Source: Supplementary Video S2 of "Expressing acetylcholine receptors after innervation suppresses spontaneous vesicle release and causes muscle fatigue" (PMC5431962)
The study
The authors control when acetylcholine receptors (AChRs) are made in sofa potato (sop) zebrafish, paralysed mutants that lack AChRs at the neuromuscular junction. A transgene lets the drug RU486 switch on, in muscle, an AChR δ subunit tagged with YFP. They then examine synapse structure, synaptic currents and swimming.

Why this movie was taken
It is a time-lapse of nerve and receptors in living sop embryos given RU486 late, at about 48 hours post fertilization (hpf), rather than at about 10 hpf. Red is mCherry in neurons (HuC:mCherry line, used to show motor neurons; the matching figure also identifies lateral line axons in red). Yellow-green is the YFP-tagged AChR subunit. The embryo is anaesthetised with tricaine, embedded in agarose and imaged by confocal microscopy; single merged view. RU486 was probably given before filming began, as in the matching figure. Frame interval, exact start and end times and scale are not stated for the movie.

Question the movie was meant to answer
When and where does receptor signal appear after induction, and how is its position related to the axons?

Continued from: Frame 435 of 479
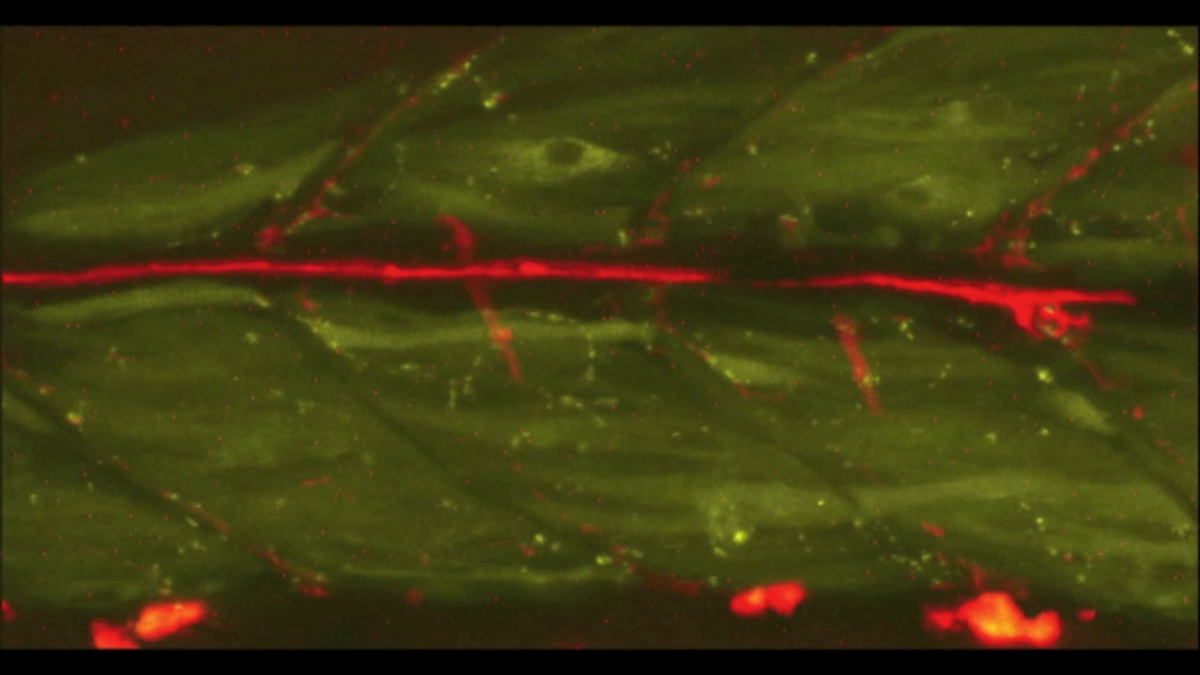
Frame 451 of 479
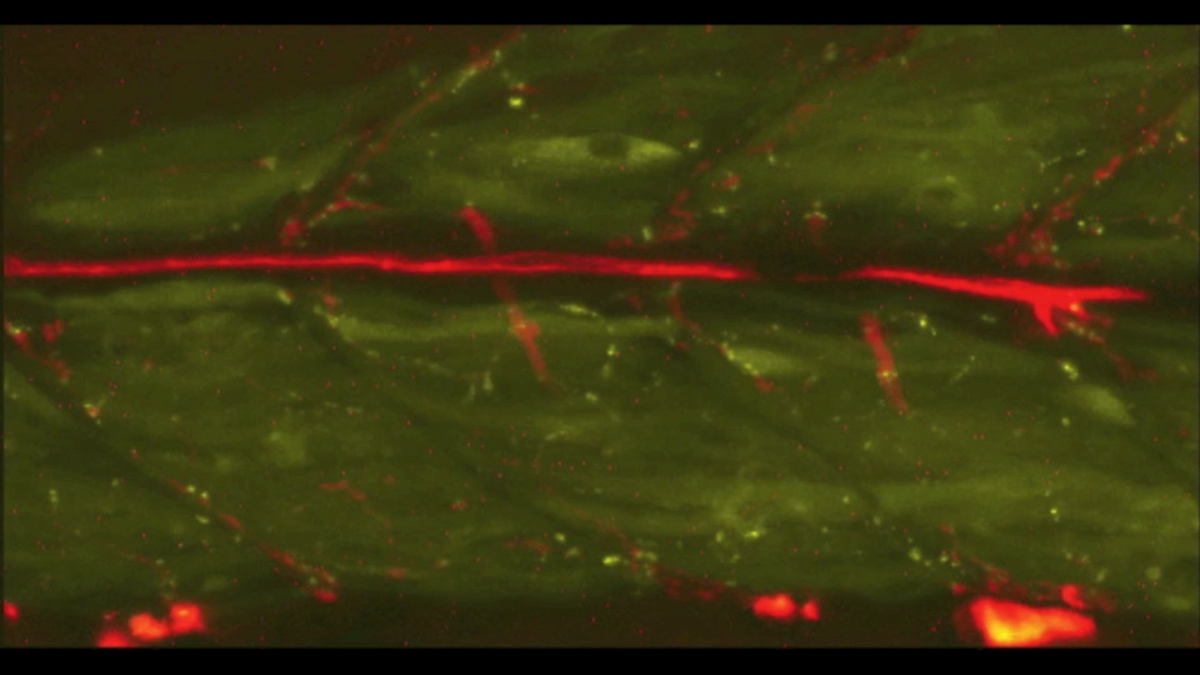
Muscle fibres keep many receptor clusters in place across two steps, probably two new time points, while their diffuse δ-YFP dims broadly. Puncta hold along the oblique branches, and the few spots on the right thick trunk move with it as the tissue drifts. Beside that trunk, a short oblique row of spots persists with no visible axon, perhaps receptor along a fine terminal. Fewer spots are detectable overall, and there is no net gain.

Diffuse signal falls by roughly a fifth, including in the cross-banded and long ventral fibres, while the region outside the muscle does not change. Depth contributes, because the lateral line's gap widens and the tissue drifts, but bleaching or subunit turnover outpacing synthesis could do the same. The compact ventral punctum breaks up into several dimmer spots, which weakens my suggestion that receptor was condensing there.

The lateral line nerve now partly separates into parallel strands, as expected of an axon bundle, still without a matching receptor row. Its terminal loops have simplified to a fork, so the neuromast reading remains tentative.

A small mCherry-positive clump of rounded bodies appears beneath the nerve at left, then is gone from that spot as similar signal appears farther left, against the drift. It could be a mobile cell carrying neuronal debris, or unrelated material entering the plane.

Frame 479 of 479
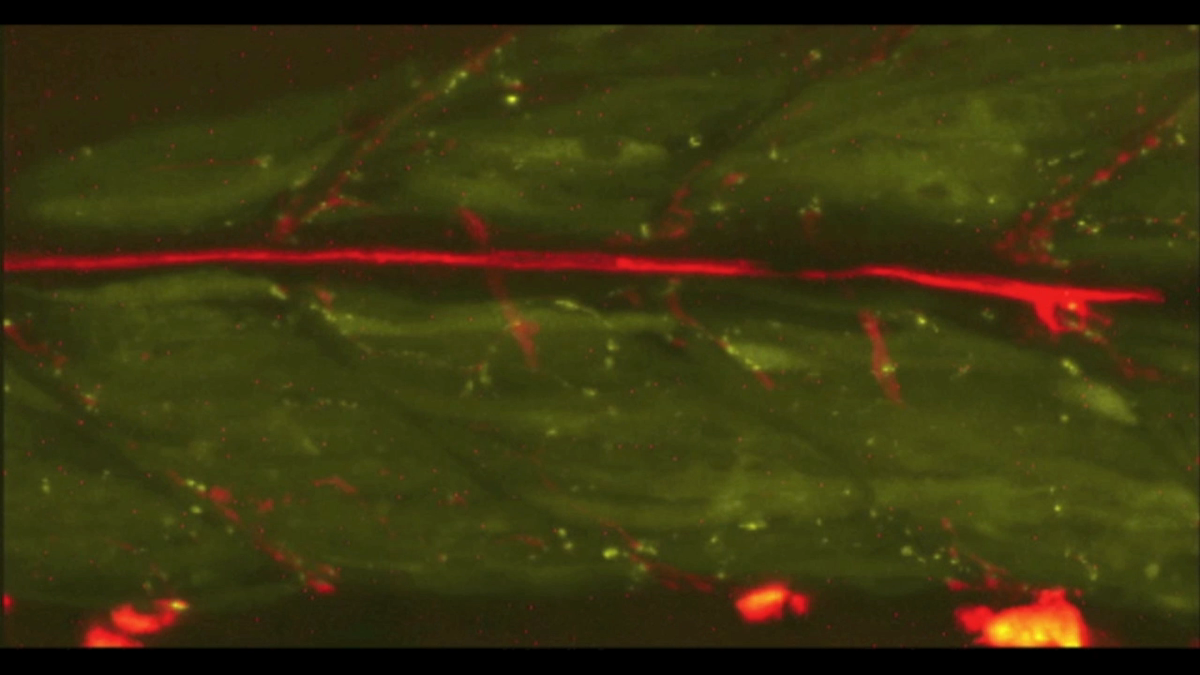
Muscle ends the movie with receptor still held at many established contacts. It makes one late step, probably a single new time point, with no net gain. δ-YFP puncta persist on the oblique branches, in the ventral network and on the right thick trunk, where they move with the nerve. Beside that trunk, the short oblique row now shows fewer spots but overlaps a trace of mCherry, which modestly supports a fine terminal there.

The dorsal fibre's nuclear gap and bright surround fade as the lateral line's dim stretch partly fills, so depth explains much of this change; the diffuse pool elsewhere holds about level. That nerve's fork is a loop again, so its earlier simplification was not real remodelling; it still has no matching receptor row. New rounded mCherry-positive bodies appear beside the left oblique ventral process, where no axon swelling was seen before, so they are more likely mobile cells or debris than new nerve endings.

Overall, late-induced fibres first filled with diffuse δ-YFP, then clustered some of it, often along fine branches already present. Exact apposition to terminals and restored transmission are not shown here; those need presynaptic markers and recordings.

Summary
Motor axons release acetylcholine onto muscle receptors. In sop, a δ-subunit mutation blocks receptor assembly, and the remaining subunits are retained in the ER (PMC4408355); RU486 lets muscle make δ-YFP, which should restore assembly. The movie shows 31 different time points, each held about 15 frames; frames 421–435 repeat frames 391–405. Real elapsed time is unknown. At frames 1–61, motor trunks and branches already crossed muscle without detectable receptor. A faint haze at frame 91 became fibre-shaped δ-YFP by frames 106–136, uneven between fibres and probably largely in the ER. One spot formed at a fibre end by frame 121, a few more on fine branches at frames 151–165, and about 30 puncta were detectable by frame 181. Detected puncta rose to about 200 by frame 286, while about nine in ten kept their places at each step and the diffuse pool kept growing. Both levelled off around frames 301–346. Later, detected puncta fell to about 140 and diffuse signal dimmed; depth, bleaching and turnover could all contribute. Persistent puncta fit scaffold-anchored clusters, probably organised through agrin, MuSK and rapsyn, though none was labelled. Rapsyn itself needs receptors to leave the Golgi in zebrafish muscle (PMC4408355), so late δ-YFP may release its own scaffold.

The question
Partly answered. Receptor signal appears first throughout muscle fibres (tentative at frame 91, clear by 106–136), then as puncta (first few at frames 121–165, many from 181). Many puncta lie on or beside fine, probably motor, branches or on swellings of axons visible before any puncta (frames 1–125). About two-thirds of the first puncta, and about half of later ones, lie very near mCherry seen beforehand, against roughly a third when the pattern is displaced. The presumed lateral line nerve never gains a matching row, and the thick trunks gain only a few spots, so proximity to any axon is not enough. Some puncta have no visible axon, and others sit at fibre ends. One merged view without a presynaptic marker cannot prove synaptic apposition, and unknown intervals prevent measuring the delay after induction.

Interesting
1. Receptor also gathers at fibre ends. The earliest spot caps a fibre beneath the lateral line nerve (frames 106–121) and stays there (frame 350). Slow fibres normally hold receptor at their ends (PMC4408355), and zebrafish embryos also have aneural clusters at somite boundaries (PMC2809748), so the muscle may mark this site without a nerve. My confidence is moderate. Test with SV2 or synaptotagmin staining, and by ablating motor neurons before induction. The beaded strand with little visible axon at frames 376–405 is a weaker candidate for an aneural site, because much of it follows branches visible at frames 106–151.

2. A large diffuse pool outlasts clustering. It surrounds probable nuclei (frame 376) and shows cross-banding in one fibre (frame 269). Subunit may be retained in the ER, perhaps because partner subunits or assembly are limiting. I am fairly confident of an intracellular pool, but not of the cause. Test with an ER marker, surface α-bungarotoxin labelling without permeabilisation, and extra partner subunits.

3. Thin mCherry branches fade as receptor arrives, mainly over frames 166–301, and are sparser at frame 479 than at frame 1. Receptor arrival could trigger pruning, but my confidence is low. The spinal cord and leftmost trunk also leave view while the lateral line nerve stays bright, and some branches return at frames 316–345, so a slow drift in imaged depth is more likely. Brighter muscle may hide dim axons, and bleaching may add to it. Test with full-depth stacks, a stable axon label and uninduced sop controls.

